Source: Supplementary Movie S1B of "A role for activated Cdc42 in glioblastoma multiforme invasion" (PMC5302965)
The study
The authors alter the amount and activity of the Rho-GTPase Cdc42 in human glioma cell lines and test what this does to cell shape, migration, invasion and growth.

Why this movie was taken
It is part of a 3D invasion assay comparing uninduced, active-Cdc42 and inactive-Cdc42 spheroids. LN229 human glioma cells carry doxycycline-inducible eGFP fused to constitutively active Cdc42 (Q61L). Spheroids, 150-200 µm across when induced, were given doxycycline for 24 h, then embedded in Matrigel and filmed live on a spinning disc confocal (10x objective, 37 °C, z-stacks every 5 min). Green is the GFP-Cdc42 fusion, so it marks the expressing cells. Single panel; the printed clock runs from 0 to about 14 h 10 min. No scale bar.

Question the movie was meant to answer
Do cells of the spheroid enter the surrounding Matrigel over time, and if so, when and how?

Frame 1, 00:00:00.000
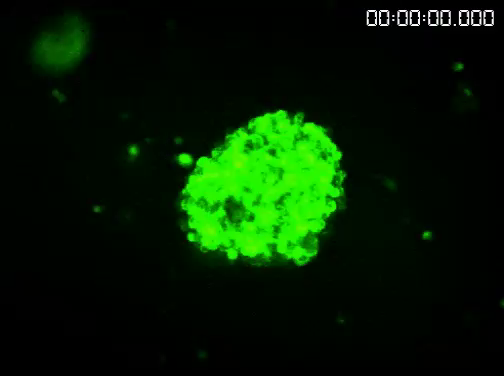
The system is a cluster of LN229 glioma cells held together by adhesion to one another and surrounded by Matrigel, a gel rich in laminin and collagen IV. Cdc42 normally cycles between a GTP-bound active and a GDP-bound inactive state, and when active it drives actin assembly through effectors such as N-WASP and supports polarity and adhesion signalling. The Q61L mutant cannot hydrolyse GTP effectively, so it stays on. The GFP fusion therefore reports which cells carry the mutant, not where signalling is strongest; if the file match is wrong, it could instead be the inactive form. The test is whether the cells loosen their contacts, grip the matrix and push into it.

At time zero, invasion has not visibly begun. After 24 h of doxycycline nearly the whole spheroid expresses the fusion, and the cells at its rim are rounded, giving a knobbly edge without long protrusions into the gel. The dim patches could be low expressers, dead cells or gaps, and the near-saturated signal hides detail inside. The few scattered cells and cell-sized bodies already in the gel were probably shed during embedding, so they should not be counted as invaders later. A blurred mass farther off is probably a second, out-of-focus spheroid.

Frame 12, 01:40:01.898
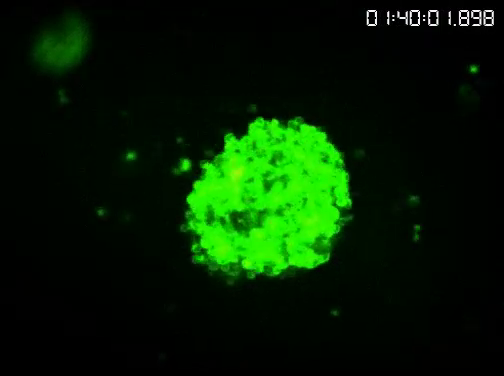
The spheroid's outer cells are loosening and remodelling their surface contacts, but the spheroid has not clearly invaded. Rounded cells bulge from the rim one by one, first on the side and top, then more widely, and a ragged fringe of dimmer cells builds along the lower edge. Some of that fringe may be cells coming into focus. The whole mass shifts slightly and widens by only about 5%, and the number of bodies lying well clear of it does not rise, so this is rearrangement rather than outward spread. Rim cells may have weakened neighbour adhesion without yet gaining firm traction on the laminin-rich gel, but the uninduced spheroid also carries rounded rim cells, so rounding alone does not report active Cdc42.

Several rim cells show the fusion as a ring around a darker centre, as expected if prenylated Cdc42 is held at the membrane, though a dim nucleus or vacuole could look similar.

One cell already outside, elongated at the start, moves about three cell diameters away from the spheroid and rounds up by about 01:20, so at least some expressing cells can migrate here and change shape as they go. Another becomes two or three small bodies, through division, fragmentation or a change of shape.

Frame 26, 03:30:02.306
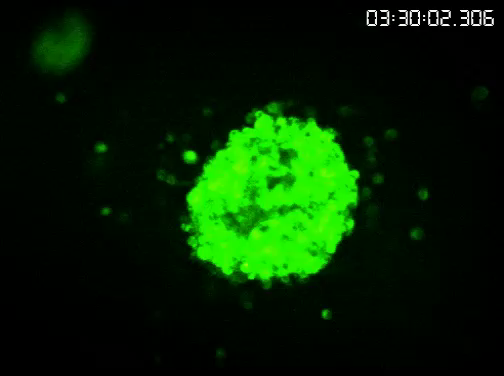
The spheroid now appears to be releasing single cells into the surrounding Matrigel, the first sign of possible invasion. Its rim cells bulge further, and from about 02:20 dim, separate round cells collect beside it, mostly along the upper right and, by 03:30, also along the upper left. Most have no obvious leading protrusion and may be squeezing through the gel in a rounded, amoeboid-like way. There is an exception: at 03:20-03:30 two bodies on the upper left stand in line, and a thin curved process runs from them back to the rim, so a few cells may leave on a trailing tether or follow one another. Active Cdc42 may have weakened neighbour contacts, though nothing here reports adhesion. Because many of the cells are blurred, some may instead have entered focus from another depth.

The spheroid widens by about 6-8%, faster than before, while the dim region within it extends into a cleft, suggesting that inner cells are also rearranging or separating.

The migrating cell that had been elongated stays round, slows and remains in the gel on the right. The small bodies near it give way to one rounded cell, so a change of shape or focus now seems likelier than division or fragmentation. Several other cells already in the gel also look rounder and larger, through spreading, swelling or refocusing.

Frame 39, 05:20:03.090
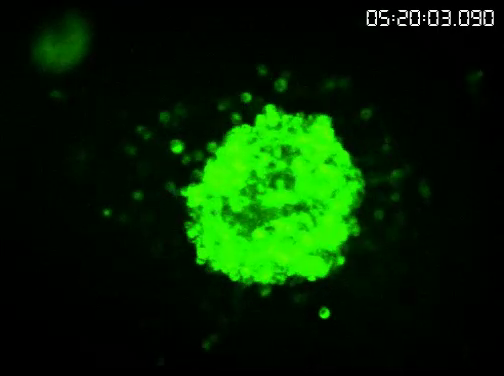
The glioma cells are now dispersing into the Matrigel as individuals. Over the top of the spheroid, rounded cells that sat against the rim at 03:30 clear it by about 04:30, and by 05:20 the farthest lie a few cell diameters out. More single cells spread along the upper left, while one cell already outside below the spheroid barely moves, arguing against general gel drift. This progressive outward displacement strengthens the case for real emigration over cells merely entering focus, though some still change depth.

Most emigrants stay round and separate, consistent with weak neighbour adhesion and possibly amoeboid-like movement. On the right, from about 04:50, a faint radial streak joins the rim to an outlying cell and others appear beside it by 05:20, possibly thin protrusions, so matrix-gripping movement may coexist. The cell beyond them that had rounded up lengthens again without moving, so an elongated shape alone does not mean migration.

The spheroid widens by a further 4% or so. Inside, its dim gaps become more broken up, and a dim patch near the lower right rim, present at the start but since filled, reopens. Cells probably continue to loosen or rearrange; local cell death or low expression could look similar.

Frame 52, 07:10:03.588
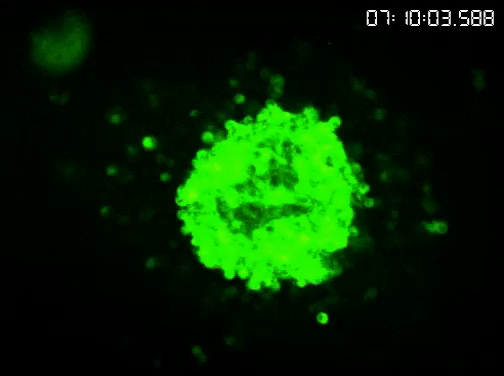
The glioma cells keep dispersing as individuals, with little spread of the main mass, which widens by about 3-4%. On the upper left, two cells already in the gel move about three to four cell diameters farther out, while the outermost left-hand cell barely shifts, so motility differs between cells. If the spheroid is 150-200 µm wide, the brighter one covers roughly 15-20 µm/h.

Some emigrants are not solitary. On the right, a single bright round cell at 06:00 has an equally bright neighbour touching it at 06:10 and a third, dimmer body by 06:20, and the small cluster then moves outward. A nearby cell probably joined it or came into focus, though division could also produce the second one, so its irregular outline is no evidence of a polarised cell. Above the spheroid, from about 06:40, two or three cells line up in a short file between the rim and a cell already out, unless they overlap at different depths. The faint streaks seen on the right at 05:20 are gone, so they are weak evidence for protrusions.

The rim still loosens cell by cell: more rounded cells bulge out, and the lower right gap opens to the edge as a frayed notch. Inside, a cell-sized bright body within the upper gap disappears and that gap becomes more continuous, probably as cells move away, change depth or lose signal.

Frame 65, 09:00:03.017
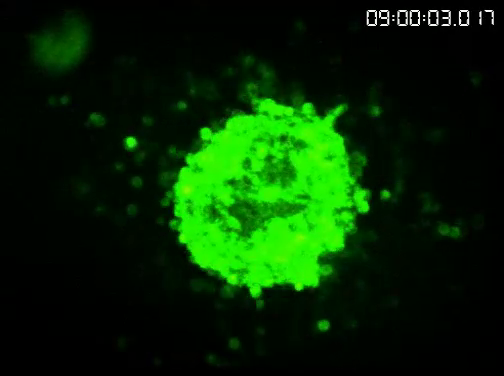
The spheroid is now producing its first lasting protrusion while the cells around it continue to disperse. At the upper right rim, a rounded bulge narrows into a rod-like process by about 08:20 and lengthens to roughly 20 µm by 08:40-09:00. A cell there has probably polarised and pushed into the gel by actin assembly, which active Cdc42 can drive, although no cell body has moved out along it yet. One isolated spike shows that the rim can polarise, not that invasion has switched to this mode.

Elsewhere, dispersal stays mostly rounded. The short file of cells above the spheroid broadens into a blurred tuft that still touches the rim, so some cells there leave close together. Beside the right rim, a cell that was already outside lengthens at about 08:00-08:20, then rounds up as it travels alongside the edge rather than away from it. The lower right notch sharpens, suggesting further local loss of cell contacts. The bright emigrant on the upper left keeps moving outward, but at roughly 10 µm/h on the same size estimate, slower than before.

The small cluster on the right settles into two touching round bodies. The main mass widens by another 4%.

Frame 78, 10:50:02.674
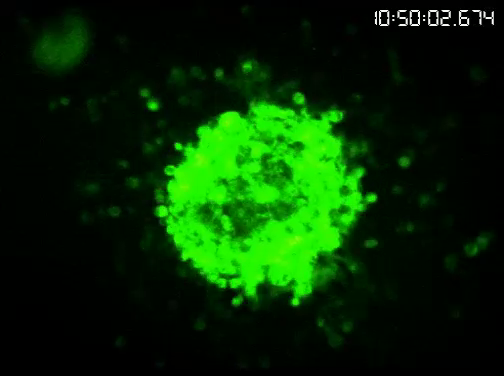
The spheroid's rim keeps coming apart cell by cell, now mainly on its left flank, while cells already in the Matrigel roam rather than simply radiate outward. From about 10:10, round cells bulge and start to separate along that flank, and the lower rim breaks into blunt lobes tipped by rounded cells, probably where neighbour adhesion is failing. The mass widens by only 2-3%, mostly through this loosened edge.

The upper right spike carries its cell partway out and then fails. From 09:10 the shaft swells, and by 09:30-09:50 a round cell body sits at its far end on a thin stalk, about one cell diameter off the rim. By 10:50 the round cell lies back close to the rim. Its stalk probably stayed attached and shortened before the cell could pull itself free.

The bright emigrant turns and travels around the spheroid at roughly 30-40 µm/h between 09:20 and 10:30, without getting farther away. The right-hand pair moves outward together, looking by turns elongated, single and double, as two touching cells would while turning. The nearly stationary cell below shrinks and dims while a larger dim body, joined to it by a narrow band, appears alongside. It may be stretching out of focus, dividing or dying.

Inside, a cell rounds off from the wall of the lower cleft by 10:10-10:30, then narrows.

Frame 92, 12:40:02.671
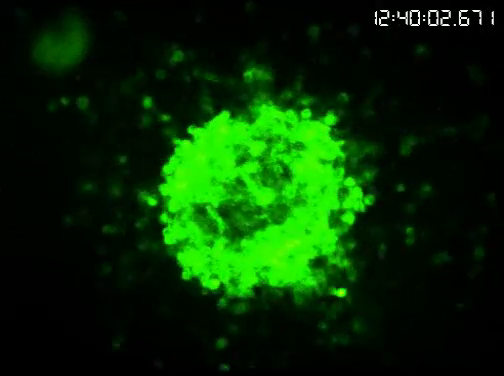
The spheroid keeps losing cohesion at its rim, and one rim cell can be followed as it moves off. The lower right lobe lengthens to about 11:30, its tip cell brightens and rounds by 11:40, and a small bright body stands apart by 12:00 while the lobe shortens. If this is the same cell, it then moves at roughly 30-35 µm/h, but mostly along the spheroid edge, and at 12:40 it shows a short bright process pointing back toward the spheroid. It may therefore still be tethered, and this motility does not amount to inward penetration of gel. A left-flank cell also clears the rim, and the smooth upper left bulge becomes jagged.

Some cells in the gel now extend long processes. Of the right-hand pair, one stays round while the other dims and, from 11:30 to 12:10, draws out into a strand about 35-50 µm long ending in a knob, as a cell spreading on matrix would. Farther up on the right, a straight streak about 70-100 µm long points outward from 11:40 onward, either a very long process or several blurred cells in line. Most emigrants remain round, and the bright upper left one nearly stops.

Inside, the cell in the lower cleft stretches into a narrow band across it, perhaps tethered to both walls as the gap deforms.

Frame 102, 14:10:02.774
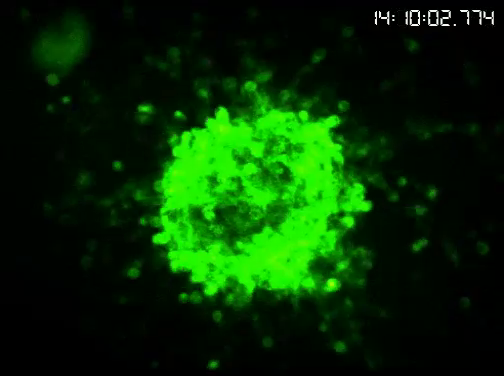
The glioma cells are still leaving, but a cell that clears the rim may remain attached. The lower right cell carries a bright tail reaching back toward the spheroid from 12:50. After 13:20 the tail shortens and the cell returns roughly 15-20 µm to the rim, rounding up. The process probably held firm and contracted, whether it trailed behind from the start or regained the rim later.

Inside, the band across the cleft parts by 13:20, leaving a knob on the upper wall, as expected if a stretched tether gave way.

Other cells do get out. Round cells separate from the lower left rim by 13:40-13:50, and an upper left emigrant travels at roughly 20-30 µm/h to the border of the neighbouring spheroid. Above the spheroid, a radial streak seen from 13:20 is by 14:10 the tail, about 40-55 µm long, of an oval cell pointing outward, which looks like polarised, matrix-gripping movement. On the far right, the outward streak resolves into three cell-sized bodies in line, so a few cells may follow one another. Part of this clarity comes from a small jump in sharpness at 14:00.

The main mass hardly widens now, although it is about 30% wider than at the start. Entry, evident from about 03:30-05:20, is mainly dispersal of round cells, with some elongated cells and short files late on.

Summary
Cdc42 is a membrane-associated switch that drives actin assembly and polarity; the Q61L form stays on. The GFP fusion shows which LN229 cells carry it, not where it signals. At 00:00 the cells form a compact spheroid with few bodies outside. By 01:40 rim cells round and bulge, but the number of bodies well clear of the mass is unchanged. From 02:20 to 03:30 round cells gather beside the rim, and by 05:20 some have moved clear of it. Bodies more than about two cell diameters from the mass rise from about 15 at the start to 30 at 05:20, 44 at 09:00 and 70 at 14:10, on all sides. Tracked emigrants move at roughly 10-40 µm/h if the spheroid is 150-200 µm wide, often pausing or turning. Most are round, but touching pairs, short files and, late on, cells with processes 35-55 µm long also appear. A rim spike formed by 08:20 carries its cell about one diameter out before the cell returns, and a lower right cell is pulled back after 13:20. The interior opens into irregular gaps. The main mass widens by about 30%, most quickly before 05:20, through loosening, flattening, growth or a change of focal level.

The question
Yes, cells appear to enter the Matrigel, mostly as rounded individuals. The frame at 00:00 shows few outside cells; 03:30 shows the first probable release, 05:20 convincing outward displacement, and 07:10, 10:50 and 14:10 a growing halo. The blurred neighbouring mass stays in place, which argues against stage drift. The sister movies sharpen the answer. The uninduced spheroid, filmed in bright field, has rounded rim cells from the start but shows its first clear outside cells only near 09:00, and by 14:10 they form an apron of flattened, elongated cells. The inactive-Cdc42 spheroid keeps a compact, ring-like signal and shows only blunt rim bulges by 14:10. Active Cdc42 is therefore associated with earlier, more scattered and rounder dispersal. This agrees with reviewed work in which Cdc42 promotes glioma migration and invasion (PMC7013281). All three spheroids widen, so widening is not evidence of invasion. The three-file order and the lack of dispersal in the other fluorescent movie support this being the active form. The answer stays partial: there is one spheroid per condition, bright field and fluorescence do not reveal the same cells, blur leaves depth uncertain, and the gel is invisible, so penetration cannot be separated from movement along gaps or loose gel.

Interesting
1. Release can reverse. The rim spike's cell moves out by 09:30-09:50 and is back near the rim by 10:50, and the lower right cell, tailed from 12:50, returns after 13:20. A contractile tether may limit escape. I am fairly sure of both returns, less of the mechanism. Test: image membrane and F-actin at higher magnification, with and without a ROCK or myosin II inhibitor.

2. Cells with Cdc42 held on leave mostly round, whereas uninduced cells spread flat. In melanoma, rounded invasion goes with high RhoA activity and can compensate for reduced Cdc42-driven invasion (PMC8253101), so roundness here may reflect lost cycling or poor grip rather than a true amoeboid programme. In keratinocytes, excess active Cdc42 impairs junction formation (PMC8220754), which could explain early scattering. Confidence is moderate for the contrast, low for its cause. Test: image all conditions with one cytoplasmic dye, a RhoA sensor and cadherin staining.

3. The interior opens while the rim sheds cells. The dim interior spreads steadily from 05:20 to the end, and a stretched band across one gap parts by 13:20. Cells may be losing cohesion throughout, but death, lost expression or a focal shift could look the same. Confidence is moderate for opening, low for cause. Test: add a nuclear marker and a death dye.

